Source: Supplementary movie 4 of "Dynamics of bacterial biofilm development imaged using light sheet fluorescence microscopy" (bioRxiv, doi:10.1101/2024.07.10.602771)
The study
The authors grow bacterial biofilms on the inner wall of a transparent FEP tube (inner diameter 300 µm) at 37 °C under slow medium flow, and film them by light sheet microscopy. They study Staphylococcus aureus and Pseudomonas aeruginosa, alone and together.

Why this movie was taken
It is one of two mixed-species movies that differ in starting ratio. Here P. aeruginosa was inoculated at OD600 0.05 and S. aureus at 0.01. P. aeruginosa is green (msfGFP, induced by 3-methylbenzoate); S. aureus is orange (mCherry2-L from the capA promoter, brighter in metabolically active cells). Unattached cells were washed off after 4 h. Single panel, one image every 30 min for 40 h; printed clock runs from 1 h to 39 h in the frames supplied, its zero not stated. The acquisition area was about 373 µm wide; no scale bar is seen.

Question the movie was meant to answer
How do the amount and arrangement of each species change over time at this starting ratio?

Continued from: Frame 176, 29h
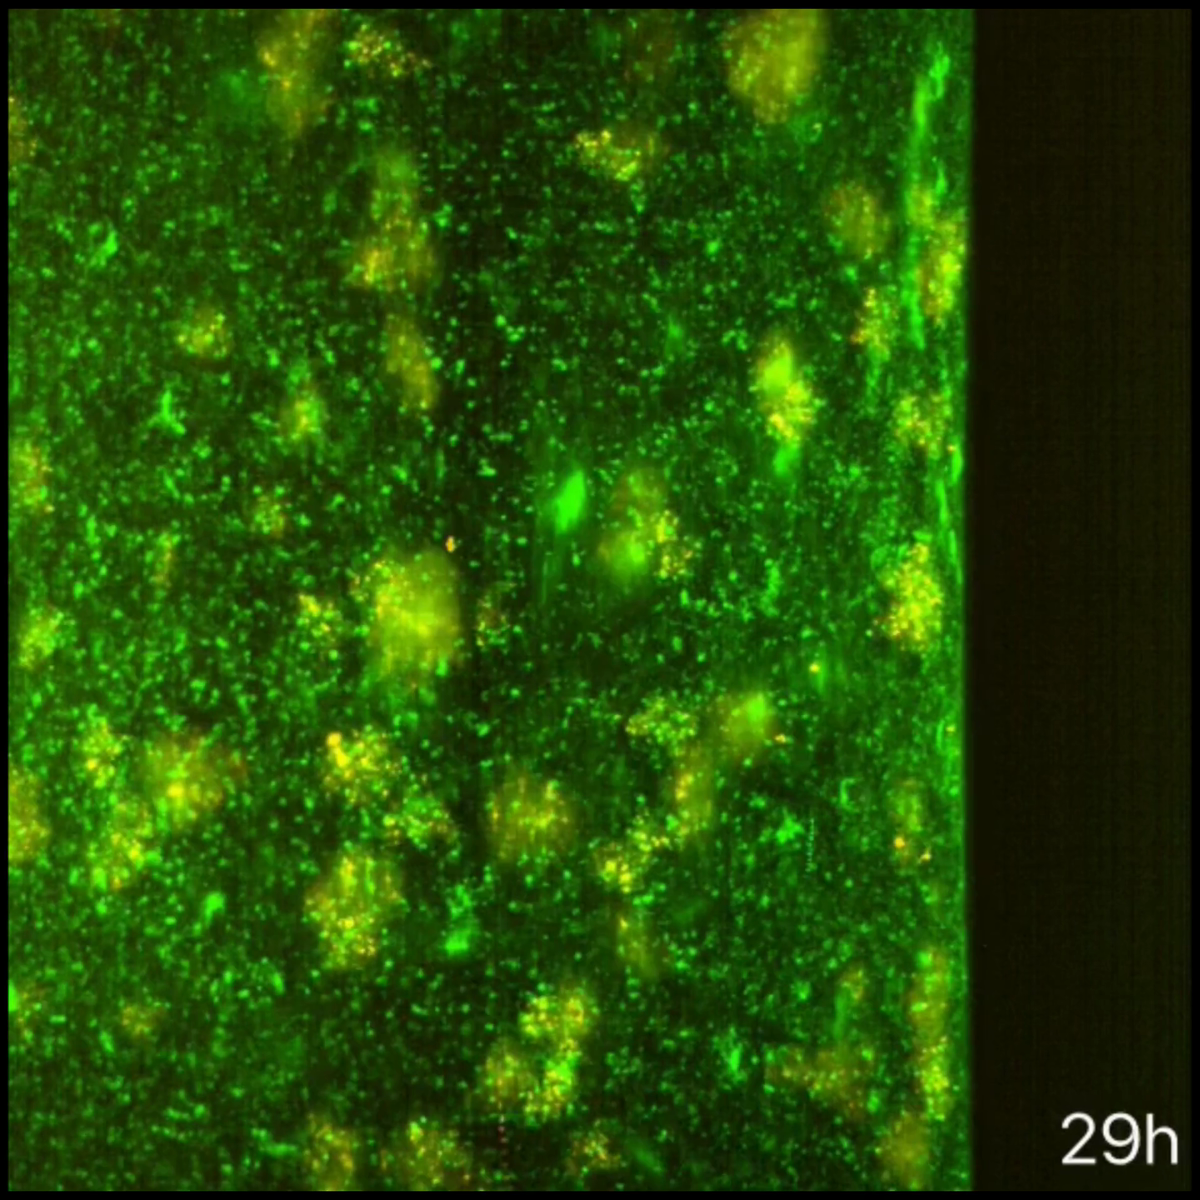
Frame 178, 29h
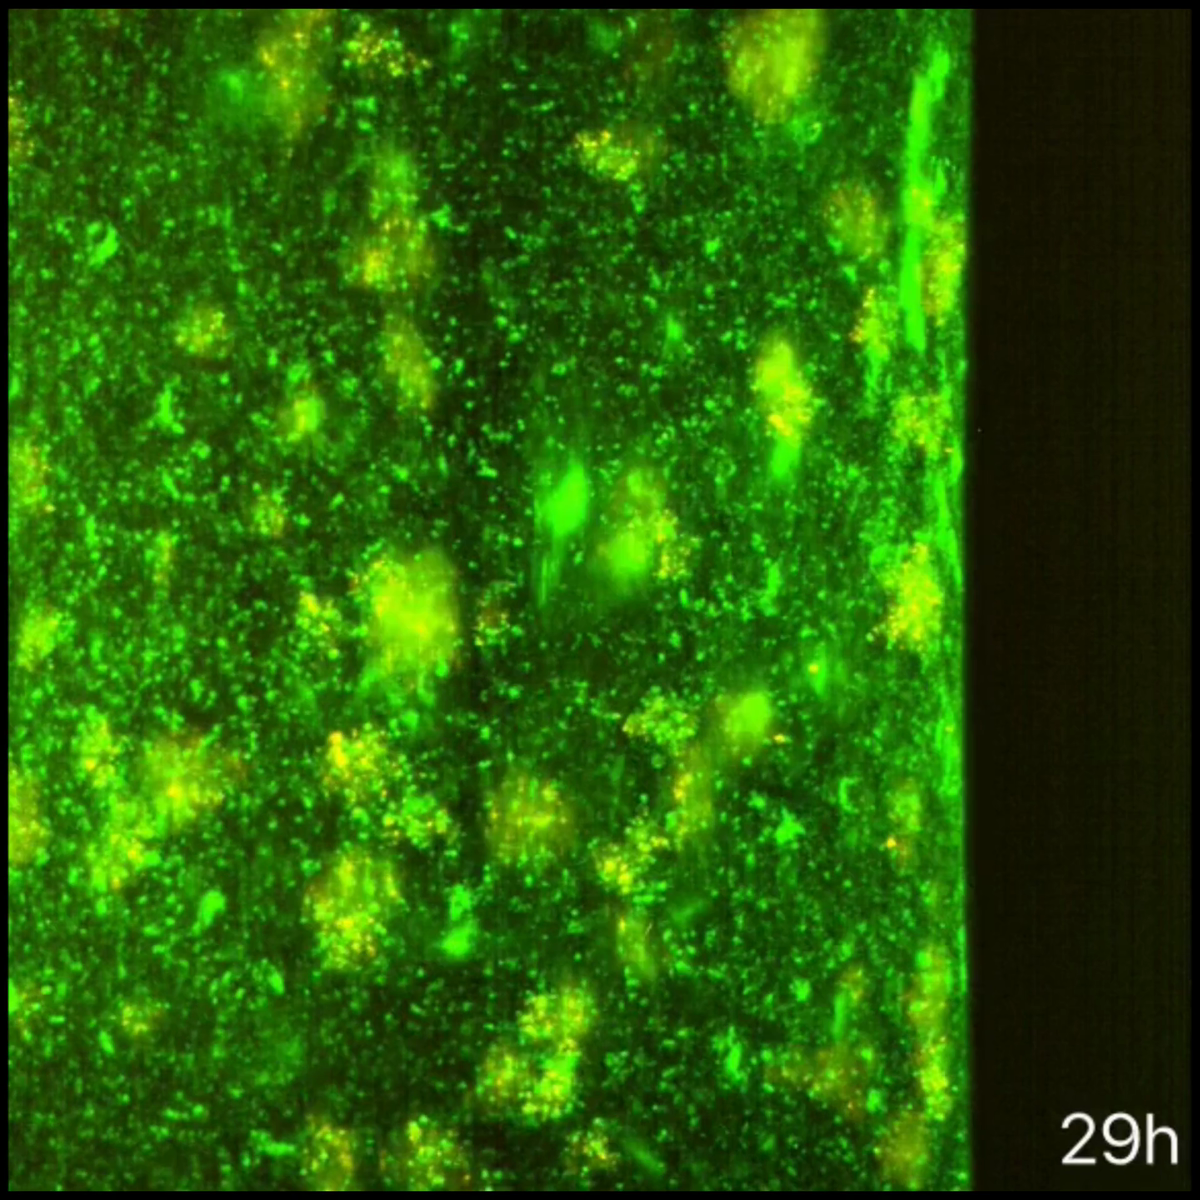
P. aeruginosa lights up across the whole field in one step. Its signal rises by about a third on the open wall, in the anchored patches and over the S. aureus clusters alike, and by about 40% in the tube-edge strand, which becomes a thick, bright band. The central patch and its tail also brighten, along outlines that were already faintly there. Growth within half an hour could add only part of this, and growth would not be expected to add the same fraction to single cells and thick groups at once. Most of the step is therefore probably more msfGFP per cell everywhere, perhaps after a change in oxygen or inducer supply, or a change in msfGFP detection. About three quarters of the bright single cells stay in place, so the attached layer itself is little rearranged.

S. aureus keeps its sites and extent, and its mCherry2 does not share the rise. msfGFP now outweighs mCherry2 over several bulky clusters, which could come from P. aeruginosa on, beside or inside them. A bright mCherry2 speck beside the large central cluster disappears, consistent with a loose fragment leaving.

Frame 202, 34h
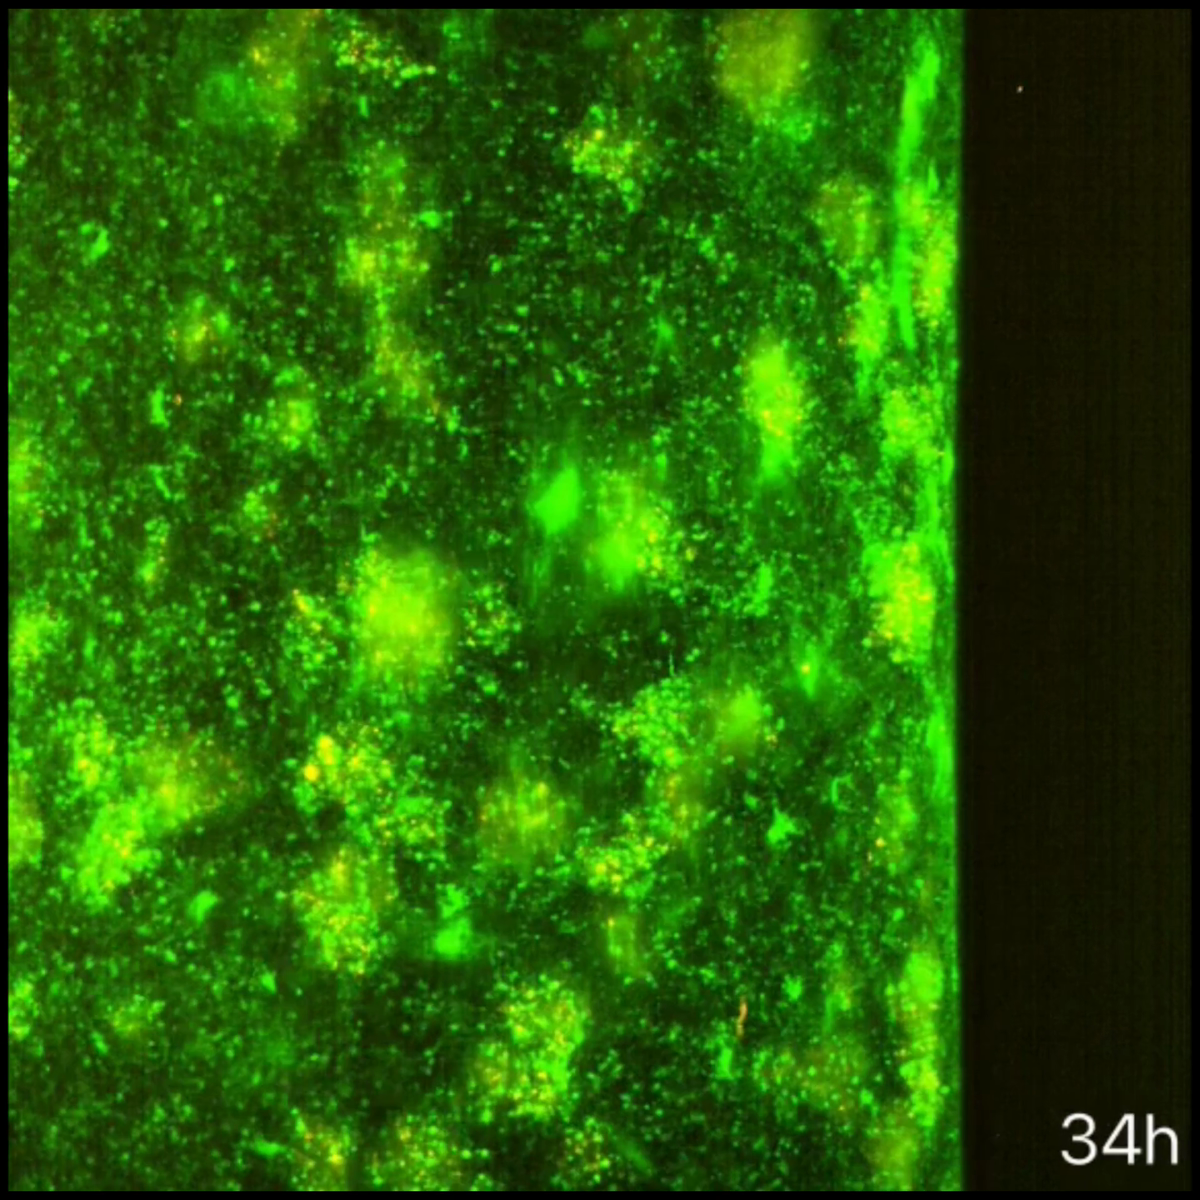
P. aeruginosa reaches its highest signal of the movie at 30–31 h and then recedes, more from the open wall than from the S. aureus clusters. Open-wall signal climbs by about a fifth and is back at its starting level by 34 h, when dots look sparser in places; over the clusters it rises by about a fifth and still keeps roughly 8% of extra signal. The central patch's tail fades again. Cells may be dividing or lodging among the cocci, so the association is tightening slightly, but overlap along the imaging direction still cannot prove entry. In other co-cultures P. aeruginosa uses type IV pili to invade and disrupt S. aureus colonies (PMC11389416).

S. aureus keeps its sites, yet several clusters become looser and grainier. Two pairs of neighbours become more continuous, and a right-central cluster widens into a granular mass studded with msfGFP. This could be loosened cocci, P. aeruginosa settling there, or a mixture. mCherry2 over the clusters falls by a little more than a quarter, consistent with lower capA activity, bleaching or loss of some cocci.

Strongly mCherry2-positive, wavy fragments appear briefly at different sites, probably pieces carried by flow. One small piece stays beside a cluster until about 33 h, then is gone, probably washed away.

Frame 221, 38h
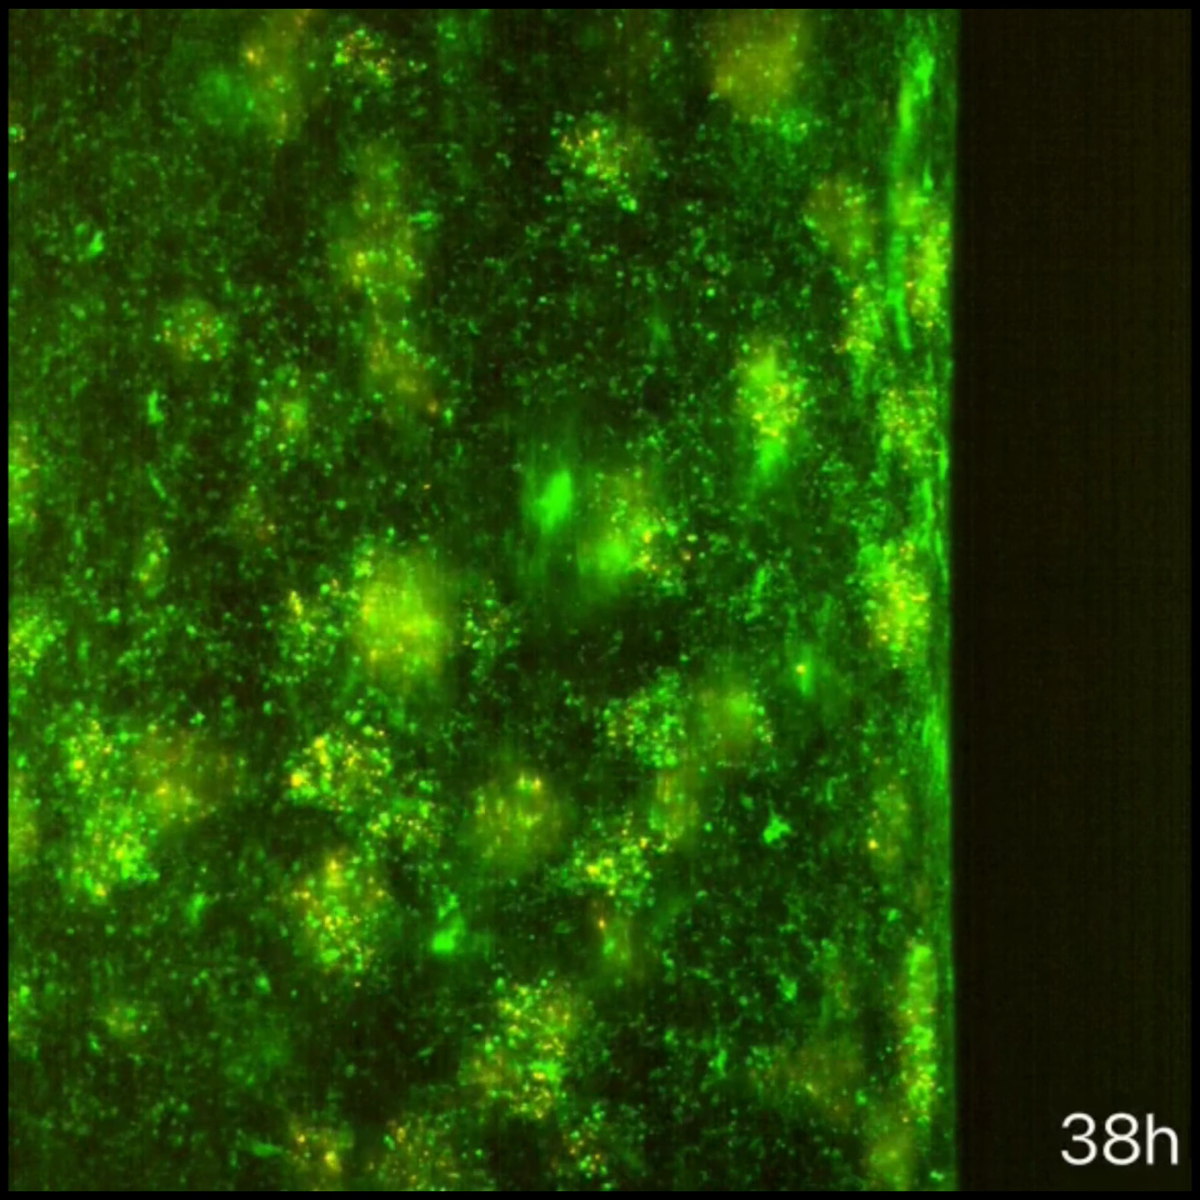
Both species hold their ground on the wall while P. aeruginosa's signal declines gradually. By 38 h it has lost about a third on the open wall and a little over a quarter in the patches and over the S. aureus clusters. The tube-edge band thins, the central patch keeps a bright core within a dimmer surround, and open-wall dots fade, yet nearly all these groups stay in place, and about 70–80% of bright single cells are found again from one image to the next. That favours less msfGFP per cell, perhaps from slower metabolism or limited oxygen, over mass detachment, although some single cells may leave.

S. aureus clusters keep their sites without being cleared, though several remain loose. As P. aeruginosa's haze recedes, separate mCherry2-positive grains stand out in many of them. The mCherry2 level itself is now nearly steady rather than recovering, so haze made the grains hard to see but does not account for the earlier fall in reporter; some cocci still retain it. P. aeruginosa grains remain interspersed with them, consistent with mixing at cluster surfaces or inside, though overlap in depth cannot separate these.

Thin mCherry2-positive fragments appear briefly near the tube edge at 35 and 36 h, consistent with S. aureus pieces still passing in the flow.

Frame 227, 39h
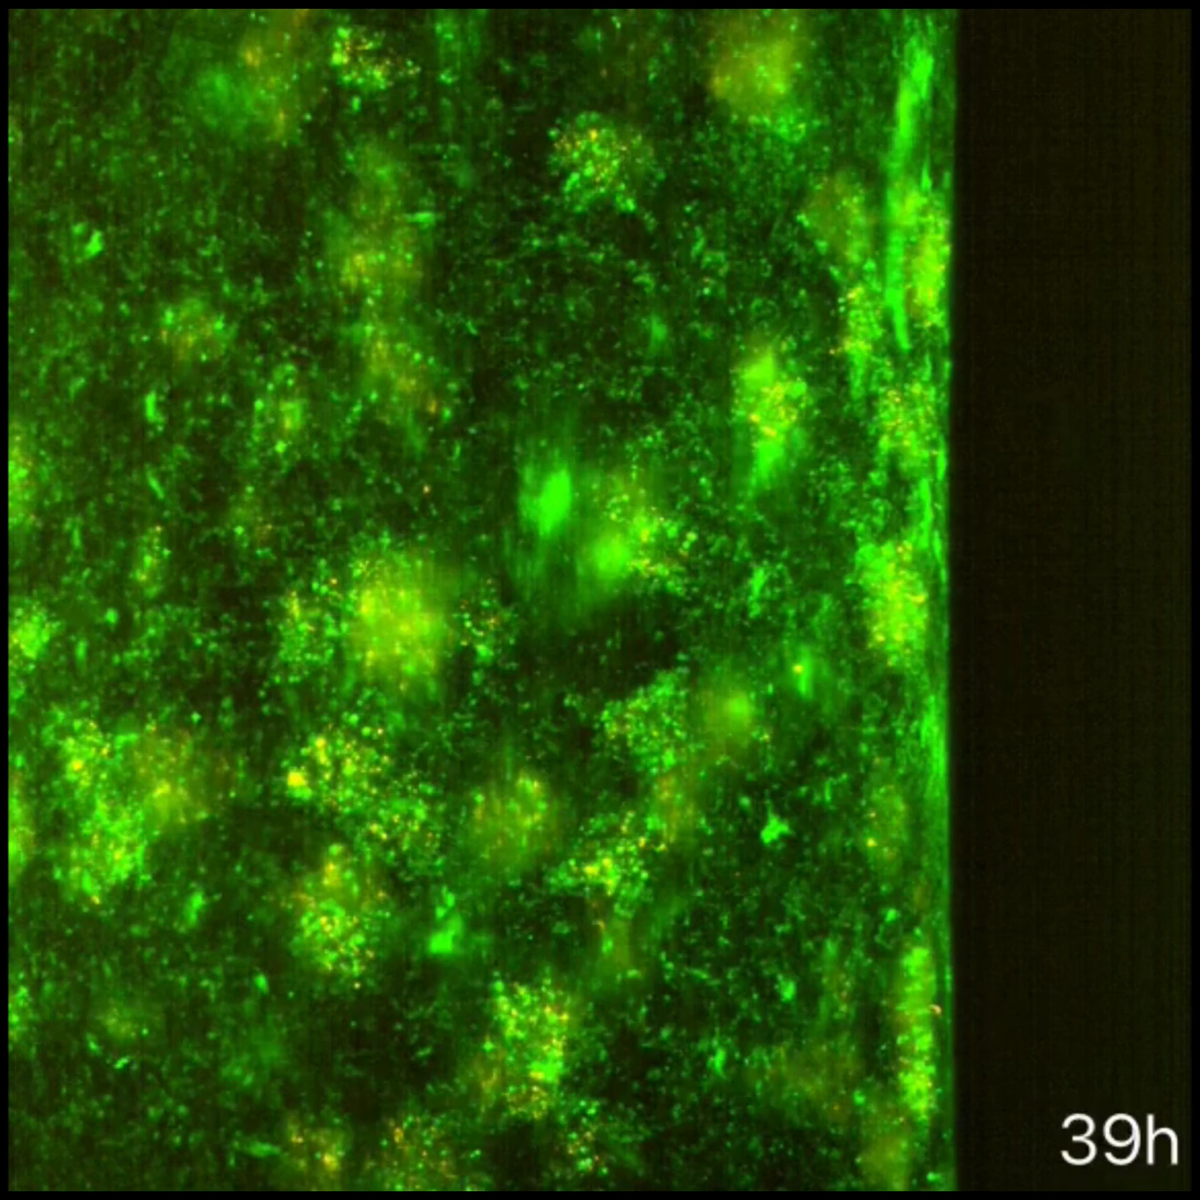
The mixed biofilm is nearly static on the wall, but P. aeruginosa's decline halts and partly reverses in the last image. Its signal rises by about 15% everywhere in that step: on the open wall, where dots become easier to see, in the tube-edge band, in the central patch and its tail, and over the S. aureus clusters. Because all these places gain the same fraction within existing outlines, more msfGFP per cell or a change in its detection is likelier than new growth, as in the 20 h and 29 h steps.

S. aureus clusters neither spread nor clear. Their mCherry2-positive grains look fainter in places as P. aeruginosa haze returns. A wavy mCherry2-positive fragment appears near the tube edge and is gone in the next image, probably a passing piece in the flow.

So P. aeruginosa's fivefold head start has not displaced S. aureus here: S. aureus persists as anchored, loosened clusters with P. aeruginosa over or among them and dispersed between. Signal alone cannot establish each species' biomass or viability.

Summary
Attached founders set the layout of this biofilm. At 1 h, S. aureus cocci formed scattered spots and clumps among faint P. aeruginosa rods, a P. aeruginosa strand along the tube edge and a small central patch. Daughter cocci apparently stayed together, so founders grew in place into clusters, their area rising about fourfold by 4 h and eightfold by 14 h. Neighbours merged, and spreading nearly stopped between 12 and 14 h, just as the capA reporter peaked and began to fall. The reporter then dimmed gradually, suggesting lower activity or bleaching; one sudden drop near 27 h was probably technical.

P. aeruginosa became widely detectable near 3 h as a steep ramp. It peaked at 5–6 h, faded by 10 h apart from a one-image pulse at 8 h, stayed low until 17 h, climbed over several images to 20–21 h, and peaked again at 30–31 h. Several steps raised signal everywhere by a similar fraction, so msfGFP per cell or its detection explains much of them. The early carpet was mobile, with only about 40% of bright cells in place half an hour later; from 20 h, about 70–90% stayed. The founding strand and patch persisted throughout. Brief mCherry2 fragments suggest some S. aureus shedding.

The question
Partly answered. S. aureus begins as separate founders (1 h), becomes compact clusters covering about 15–20% of the viewed wall (14 h) and still occupies most of those sites, loosened, at 39 h. P. aeruginosa changes from sparse rods to a transient mobile carpet (4–8 h), then to a stationary layer of single cells, an edge band, patches and strong overlap with S. aureus clusters (20–39 h). S. aureus dominates the signal early and P. aeruginosa late, but no clear displacement is visible. Amounts remain uncertain because both reporters depend on cell state. In the companion movies, S. aureus alone covers more than half of the wall by 13 h and about 90% by 21 h; at equal ratio its clusters cover about half by 10 h, then break up from about 25 h into sparse remnants. Here they stay smaller but persist. That suggests an effect of starting ratio, but it rests on single movies with different displays and founder densities.

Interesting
S. aureus stops spreading while open wall remains (12–19 h), in small and large clusters alike. Because S. aureus alone keeps spreading in the same kind of tube, P. aeruginosa products or competition for oxygen or nutrients are likelier than a limit of the tube itself; growth could also turn into the lumen. I am fairly sure of the arrest in extent, not its cause. Measure cluster volume with fresh medium and with P. aeruginosa quinolone or phenazine mutants.

P. aeruginosa switches from a carpet that turns over (3–9 h) to one that stays put (from 20 h). I am confident of the difference, since repeated frames of one image show no turnover, but not of whether early cells crawl or exchange with the flow. Film at one image per minute with type IV pilus and flagellar mutants. P. aeruginosa tails also extend along the tube axis from the same end of several groups, possibly as cells sheltered from flow; reverse the flow and track beads.

P. aeruginosa signal comes to cover S. aureus cluster sites, with grains of both reporters interspersed by 39 h and some clusters widened from about 31 h. This could be surface settlement, haze from another depth, or pilus-driven entry and loosening as in other co-cultures (PMC6910820, PMC11389416). Overlap is certain; entry is a guess. Test with three-dimensional stacks, single-label controls, viability staining, and P. aeruginosa lacking type IV pili.

